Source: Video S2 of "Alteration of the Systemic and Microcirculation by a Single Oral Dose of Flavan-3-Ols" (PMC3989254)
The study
The authors give anaesthetised male Wistar rats a single dose of a flavan-3-ol fraction (cocoa-type polyphenols, 10 mg/kg) or distilled water through a gastric tube, and observe the small blood vessels of the cremaster muscle by intravital video microscopy. Blood pressure, heart rate and arterial blood flow are measured in other rats.

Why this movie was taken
It shows the cremaster muscle 5 min after flavan-3-ols; Video S1 is the view before the dose. The muscle is spread over a chamber, superfused with buffer at 37°C and transilluminated with halogen light. It is a single-panel colour view with no fluorescent marker. The paper measured red blood cell velocity in arterioles 15–20 µm in resting inner diameter, and counted newly recruited capillaries, but no vessel is labelled here. The printed clock runs from about 12 min 53 s to 13 min 21 s (about 28 s); its zero point is not stated. No scale bar.

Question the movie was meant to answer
What does blood flow in the small vessels of this muscle look like at this time after the dose?

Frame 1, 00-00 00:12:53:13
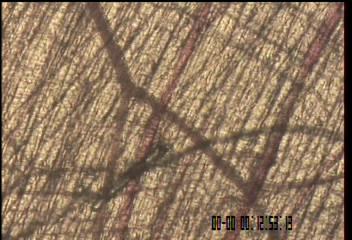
The cremaster is a thin sheet of skeletal muscle whose parallel fibres, seen here as fine oblique striping, are supplied by arterioles, drained by venules and served by capillaries lying between the fibres. Arteriolar smooth muscle sets resistance, balancing sympathetic tone against endothelial dilators such as nitric oxide and signals from the working fibres. When arterioles relax, red cells move faster and can enter capillaries that were barely perfused. The experiment asks whether an oral flavan-3-ol dose shifts this balance; at 5 min, little of it has probably been absorbed, so a nerve or hormone relay from the gut is a plausible route.

The muscle is already in its post-dose state. Haemoglobin absorbs the transmitted light, and at least two vessels running along the fibres carry enough red cells to look red. A darker, branching strand crosses the fibres and meets one of them; it is probably a vessel at another depth, while the greyer crossing strands could be vessels, nerve or connective tissue. Arterioles and venules cannot be separated without flow direction. Most thin lines between fibres could be fibre borders or capillaries, so this still shows blood content, but neither velocity nor recruitment.

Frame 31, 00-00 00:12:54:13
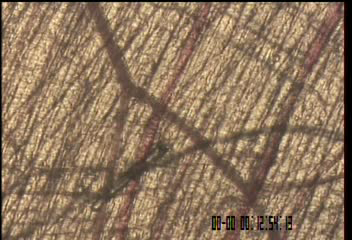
Red cells are already moving through the capillaries between the fibres. In a straight capillary between the middle and right-hand vessels they travel in single file, spaced by plasma, toward the grey crossing strand at roughly two cell lengths per second. In a left-hand capillary they run at more than twenty. Such unevenness is typical of resting muscle, where small differences in pressure and resistance set the flow in each path.

The larger vessels hold their calibre and stay filled, so no arteriole visibly dilates or constricts; smooth muscle responses usually take longer than a second. Their densely packed cells form a column with few gaps to follow.

Beside the right-hand vessel, a fine, winding line is a capillary too: dark cells and paler plasma gaps creep along it, away from that vessel, at about two cell lengths per second. Its patchiness is therefore uneven red-cell content, and gives no sign of recruitment by the dose.

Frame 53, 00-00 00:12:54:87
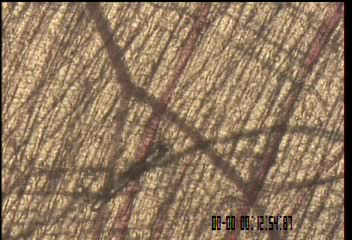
Capillary flow continues at very different speeds in neighbouring paths. Red cells in the straight capillary keep moving at a little over two cell lengths per second, while those in a curved capillary nearer the middle vessel pass at about six. The larger vessels stay filled and do not visibly pulse, although this interval probably spans several heartbeats; in other small-vessel beds upstream resistance damps most of the arterial pulse. The fibres neither twitch nor shorten, so no contraction is compressing the vessels.

A pale plasma gap leaves the edge of the middle vessel through a fine side branch. Blood diverging from it in this way suggests that the middle vessel is a feeding vessel, probably an arteriole.

In the winding capillary beside the right-hand vessel, cells and a small gap shift further from that vessel, so its slight change in clarity fits uneven red-cell spacing. This shows perfusion, but nothing here ties it to flavan-3-ols.

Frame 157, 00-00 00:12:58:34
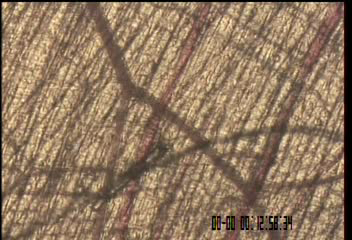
Blood keeps moving through the capillary network for another 3.5 seconds while the larger vessels hold their calibre and the fibres do not contract. Red cells in the straight capillary advance at about two and a half cell lengths per second. In a short capillary beside the middle vessel, just past the dark strand, cells enter and then stand almost still. Stationary and flowing capillaries therefore coexist under the same arteriolar tone, probably because local pressure differences are tiny.

The right-hand vessel changes from redder to browner at a fixed place. A plasma gap or a flowing blood front would move, so the difference probably reflects depth or overlying tissue. Faint mottling in the browner stretch does creep away from the red segment at a fraction of a cell length per second; it could be very slow blood or slowly shifting tissue above it.

The winding capillary carries small gaps outward along the same course, so it was already perfused rather than newly recruited.

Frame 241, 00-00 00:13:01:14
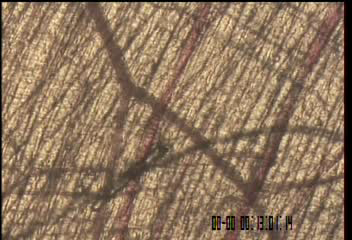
Arteriolar tone still shows no visible shift, yet capillary flow is intermittent. The larger vessels keep their calibre for another 2.8 seconds, about eight in all. Meanwhile one capillary on the left carries no red cells for about the first second, then cells reappear and stream through it. A capillary near the crossing of the dark and grey strands moves its train of cells in short advances and pauses. Such starts and stops without a change in the larger vessels suggest local differences in pressure or in how cells divide at branch points.

Another plasma gap leaves the middle vessel by the fine side branch at close to twenty cell lengths per second. This repeated divergence strengthens the reading of that vessel as a feeding arteriole.

In the winding capillary small gaps continue to pass away from the right-hand vessel, so its changing clarity reports red-cell spacing. None of this can be assigned to the dose without comparison with the pre-dose view.

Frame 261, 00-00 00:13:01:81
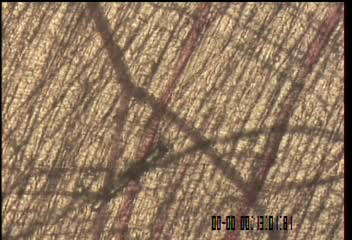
Capillary flow quickens while the larger vessels stay the same. Red cells in the straight capillary now cover close to four cell lengths per second, against about two when the clip began. Neither calibre nor blood content changes visibly in the larger vessels, so the cause is probably a small change in local pressure or in the resistance of cells ahead. Two-thirds of a second is short for smooth muscle, and a dilation upstream of the field cannot be excluded.

A distinct plasma gap moves outward along the winding capillary at roughly three cell lengths per second. It explains why part of that line looks faint and then clears as cells follow.

The capillary near the crossing of the two strands does the opposite: its last red cells leave and none follow. It may still carry plasma. Gaining speed in one path while cells disappear from another is not net recruitment.

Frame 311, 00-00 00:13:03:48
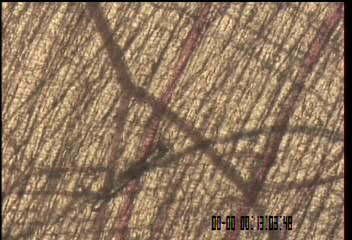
The capillaries redistribute red cells while the larger vessels hold their calibre and the fibres stay relaxed for another 1.7 seconds. In the winding capillary the plasma gap travels on, away from the right-hand vessel, and reaches the point where a side branch joins before the interval ends. Cells follow behind it, so the line becomes fairly distinct again. That side branch carries its own cells toward the junction about twice as fast, showing that two capillary streams merge here.

The straight capillary keeps its faster flow, about three and a half cell lengths per second. In a capillary on the left, a cell that was nearly still suddenly moves along it, while the one near the crossing of the strands remains without red cells.

About ten seconds have passed without visible arteriolar dilation or constriction. This cannot exclude slow vasomotion, but cell traffic clearly changes faster than calibre.

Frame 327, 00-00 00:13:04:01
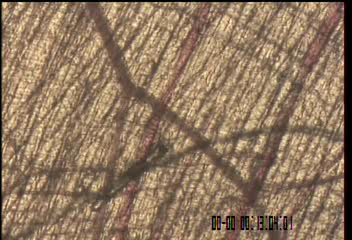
Blood flow in the network continues unchanged for half a second, roughly two or three heartbeats in an anaesthetised rat. The larger vessels neither pulse nor change calibre, and the right-hand vessel's red-to-brown boundary does not move. Red cells in the straight capillary still advance at about four cell lengths per second, but they are sparser than at the start. Faster movement with fewer cells means that red-cell delivery has not necessarily risen.

In the winding capillary a pale gap lies beyond its junction with the side branch, while cells occupy much of the stretch before it. The line therefore looks complete near the right-hand vessel and broken further away.

Fine crossbars lie over the middle vessel just past its crossing with the dark strand, and their spacing does not visibly change. They could be structure in an overlying fibre or in the vessel wall; either way, they show no local shortening.

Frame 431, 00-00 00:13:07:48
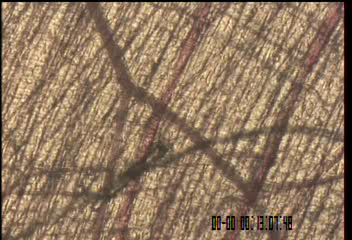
Capillary flow continues for another 3.5 seconds, making about 14 in which the larger vessels show no visible change in calibre. Arteriolar vasomotion often has a period of several seconds to tens of seconds, so large, fast swings are unlikely in these vessels, although slow or small ones remain possible.

The straight capillary keeps its faster, sparse traffic at close to four cell lengths per second. Beside the middle vessel, cells that had been nearly stationary clear away, and from the middle of the interval a procession of cells passes through the same capillary. Flow has restarted there without visible arteriolar dilation, so a capillary can gain red cells through local redistribution alone.

Another plasma gap leaves the middle vessel by its side branch. In the winding capillary a few small gaps pass outward early on, then cells fill more of its length and keep it traceable. Flow is plainly present, but an effect of the dose cannot be isolated here.

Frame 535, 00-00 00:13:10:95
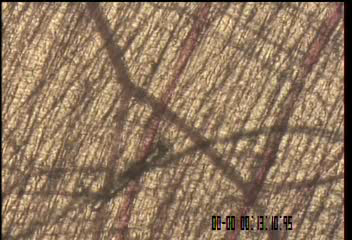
Red-cell traffic shifts again while arteriolar tone appears steady. The larger vessels keep their content, and they and the dark crossing strand keep their width through nearly 18 seconds, so no constriction is visible; the fibres stay relaxed.

The winding capillary carries closely spaced cells for most of this interval and remains traceable. Plasma gaps then enter at the end nearest the right-hand vessel and move outward, so that part weakens first and the line is hard to follow by the end. The capillary has received a stretch of cell-poor plasma rather than closed.

In a capillary on the left, cells slow to a halt and begin to drift backward. Reversal suggests that the pressures at its two ends are almost equal, so that a small change nearby can turn the flow around. The straight capillary slows slightly, to a little over three cell lengths per second. These local changes do not report a shared response to the dose.

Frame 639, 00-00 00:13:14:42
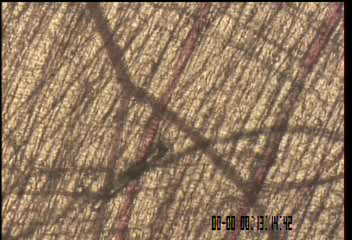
The capillaries show strong, independent changes over 3.5 seconds while the larger vessels keep their calibre, bringing the record to about 21 seconds. A crowded train of red cells enters the straight capillary in the later part and travels at about three and a half cell lengths per second. Its cell content therefore rises without visible dilation of a larger vessel, probably because branch points divide cells unevenly.

On the left, one capillary flows backward for several cell lengths. Nearby, cells in another stop and sway in place for more than a second near the end. Brief stops and reversals suggest that the driving pressure across these segments is very small.

In the winding capillary plasma gaps move outward one after another, with cells between them, which explains why it fades and reappears. By the end a gap lies at its near end. The fibres do not contract, so this redistribution needs no mechanical squeezing.

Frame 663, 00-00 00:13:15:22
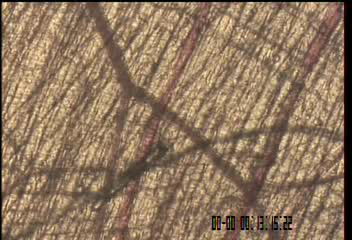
Flow restarts in one place and thins in another within 0.8 seconds. On the left, the capillary whose cells had stopped begins to stream again, and the one that had reversed moves quickly in its original direction. A third, fast capillary carries a long plasma gap, so it holds hardly any red cells for much of this interval. The larger vessels keep their calibre and the fibres stay relaxed; these are changes in cell distribution, with no visible change in smooth muscle tone.

The straight capillary remains crowded with cells moving at about three cell lengths per second. In the winding capillary a plasma gap several cells long moves away from the right-hand vessel.

The right-hand vessel's red segment still ends at the same place, unlike the moving gaps in the capillaries. A flowing blood front should have shifted, so depth or overlying tissue remains the better explanation, although a stalled column would also stay put.

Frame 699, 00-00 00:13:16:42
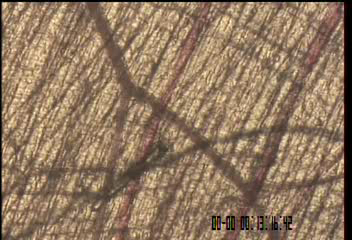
Red cells return to a capillary that had carried none for about 13 seconds: near the crossing of the dark and grey strands, a single cell passes toward the crossing. The capillary was therefore open but cell-free, and its refilling is part of ordinary intermittent flow rather than clear recruitment by the dose. The larger vessels keep their calibre over 1.2 seconds, and the fibres neither twitch nor shorten.

A small dark patch at the start of the right-hand vessel's browner stretch stays in place. Cells carried by normal flow should be swept along, so it is probably overlying tissue or wall, although a stuck cluster cannot be excluded.

The straight capillary stays crowded and slows slightly, to just under three cell lengths per second. The long plasma gap in the winding capillary advances at about one and a half cell lengths per second, with cells following it. Another gap leaves the middle vessel by its side branch.

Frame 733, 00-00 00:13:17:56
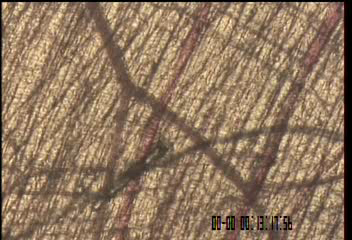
The capillary streams continue for 1.1 seconds, while the larger vessels hold their calibre and the fibres stay relaxed, about 24 seconds into the record. In the winding capillary the long plasma gap moves through the middle of its course and red cells occupy the stretch behind it, nearest the right-hand vessel. Cells also lie ahead of it, beyond the gap, so the line is patchy because cell-rich and cell-poor lengths follow each other.

The straight capillary remains crowded and moves at about two and a half cell lengths per second, slower than when its cells were sparse. More cells in a narrow tube raise its resistance, so crowding could itself contribute to the slowing, although a lower driving pressure would do the same.

A fresh plasma gap again leaves the middle vessel through its side branch, in the same direction as before. The stable direction supports this vessel as a source for the branch, while the absence of calibre change gives no sign of a new arteriolar response.

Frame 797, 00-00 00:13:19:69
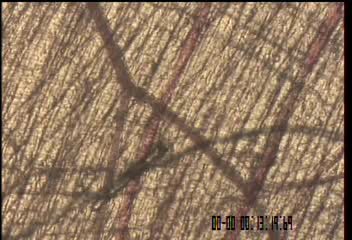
The microcirculation holds its larger-vessel calibre for another 2.1 seconds, about 26 in all, and the fibres do not contract. Flow in the straight capillary slows to roughly two cell lengths per second, about half its earlier peak, while its upper part stays full of cells. A capillary nearby continues at about six, so this is not a general fall in perfusion; local crowding or a small pressure change is more likely.

In the winding capillary the plasma gap reaches the far part, just before the side-branch junction. Its course is therefore easier to trace near the right-hand vessel, where cells have refilled it, and breaks up further on. The gap's outward progress shows the direction of flow directly.

The tip of the adjoining red segment looks somewhat redder by the end without advancing, which gives no direction for flow in that larger vessel. Any smooth muscle response to the dose is too slow or small to see, or was already established.

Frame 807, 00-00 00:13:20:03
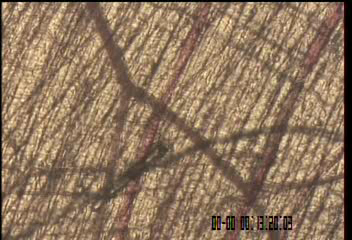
The larger vessels keep their width over this third of a second, which is only one or two heartbeats and too short for arteriolar smooth muscle to change calibre much. Capillary flow continues beneath that steady picture. The stretch of winding capillary nearest the right-hand vessel holds cells, while the long plasma gap has passed the side-branch junction. The line is therefore clear along much of its traceable course.

Near the crossing of the dark and grey strands, the capillary that had long been without red cells now carries several, moving faster than the isolated cell that passed earlier. Its flow is increasing locally, with no matching dilation of a larger vessel. As capillaries in this field also stop and empty, this gain cannot be read as recruitment caused by the dose.

The straight capillary stays crowded and slow, at about two cell lengths per second. Neighbouring capillaries are thus changing in different directions.

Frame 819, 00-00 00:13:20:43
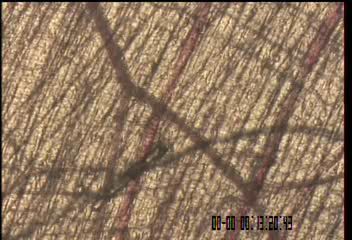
The larger vessels hold their calibre for another 0.4 seconds, bringing the record to just over 27, and the fibres stay relaxed. This would fit either an unchanged tone or a response to the dose that was already established.

The capillary near the crossing of the two strands keeps its renewed red-cell flow, now at several cell lengths per second. The straight capillary is still crowded and slow. The two have exchanged their states since the middle of the record, when the first was empty and the second moved faster, so total exchange capacity need not have changed.

In the winding capillary the long plasma gap lies beyond the junction and another pale gap occupies the end nearest the right-hand vessel, with cells between them. The line therefore stays visible but uneven. The flicker within tenths of a second adds little, because the gaps themselves move much more slowly.

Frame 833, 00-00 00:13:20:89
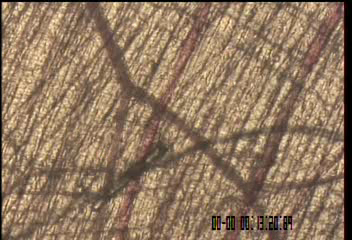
The microcirculation ends this interval perfused, with steady larger vessels and uneven capillary flow. Over the last half-second those vessels keep their calibre and the fibres stay relaxed. Red cells still move in the straight capillary at about two cell lengths per second and faster in the capillary near the crossing of the two strands. A pale plasma gap occupies the end of the winding capillary nearest the right-hand vessel, so its near end softens while cells lie further along.

The record now covers almost 28 seconds. Capillaries have stopped, restarted, emptied or reversed without visible dilation or constriction of the larger vessels. That suits steady smooth muscle tone, whether unchanged by the dose or already reset before the clip began, with flow redistributed locally. Speed in the larger vessels remains unknown because their packed columns show no cells to follow. Whether flavan-3-ols raised flow or opened capillaries needs comparison of matched vessels before and after the dose.

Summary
The cremaster's parallel muscle fibres are supplied by arterioles, whose smooth muscle sets resistance, and by capillaries, where oxygen exchange occurs. From 12:53:13 to 13:20:89 the larger vessels stay filled and keep their calibre, the dark crossing strand keeps its width, and the fibres do not contract. Tone was probably steady, either unchanged or already reset.

Between the fibres, single-file red cells and plasma gaps move continuously. Speeds differ about tenfold: roughly two to four cell lengths per second in a straight capillary between the middle and right-hand vessels, six in its neighbour and over twenty in one on the left. The straight capillary quickens by 13:01:81, fills with a dense train around 13:14:42 and slows by 13:19:69. Other capillaries stall, reverse or lose their cells for about 13 seconds and regain them. The fine winding line is a perfused capillary carrying blood away from the right-hand vessel; its fading marks plasma gaps passing along it, and a side branch flows into it. Plasma gaps repeatedly leave the middle vessel by a side branch, so it is probably a feeding arteriole.

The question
The movie answers this largely for capillaries: at this time after the dose many are perfused, with uneven, intermittent flow in both directions, as 13:01:81, 13:14:42 and 13:16:42 show. It answers little for the larger vessels, whose packed columns show steady content but no trackable cells apart from a faint creep in the right-hand vessel's browner stretch. The pre-dose movie also shows moving capillary cells, with speeds overlapping those here. There, grain can be seen moving along the middle vessel at about four to five cell lengths per second and more slowly along the right-hand one. Its disappearance from the middle vessel after the dose could mean flow too fast for the camera, but the field and focus also changed, so a rise in flow is not shown. Recruitment is not shown either, because capillaries empty and refill spontaneously within this clip. No scale is given and no vessel is confirmed as one of the measured arterioles.

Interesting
1. Capillaries stop, restart and reverse while larger vessels keep their calibre. Local pressure balance and uneven division of cells at branches could explain this; dilation upstream of the field is an alternative. In resting rat spinotrapezius most visible capillaries support red-cell flow, at a mean of about 240 µm/s (PMC8087980). With a red cell of about 7 µm, the slowest here would be well below that, which may reflect the preparation. Confidence is high for the intermittency and low for its cause. Minutes-long records of all capillaries before and after dosing and after vehicle would test whether the dose changes it.

2. Neighbouring capillaries flow in opposite directions. Countercurrent capillary flow is known in muscle, though thought to add little to oxygen shunting (PMC10165549). Confidence is high for the directions. Mapping each path to its arteriole and venule would show whether this is true countercurrent supply.

3. The right-hand vessel changes from redder to browner at a fixed place, and faint mottling in the browner part creeps along it. Overlying tissue or depth is likeliest for the colour; nearly stagnant blood could explain the creep. Confidence is low to moderate. Focusing through the muscle, oximetry and labelled red cells would separate these.

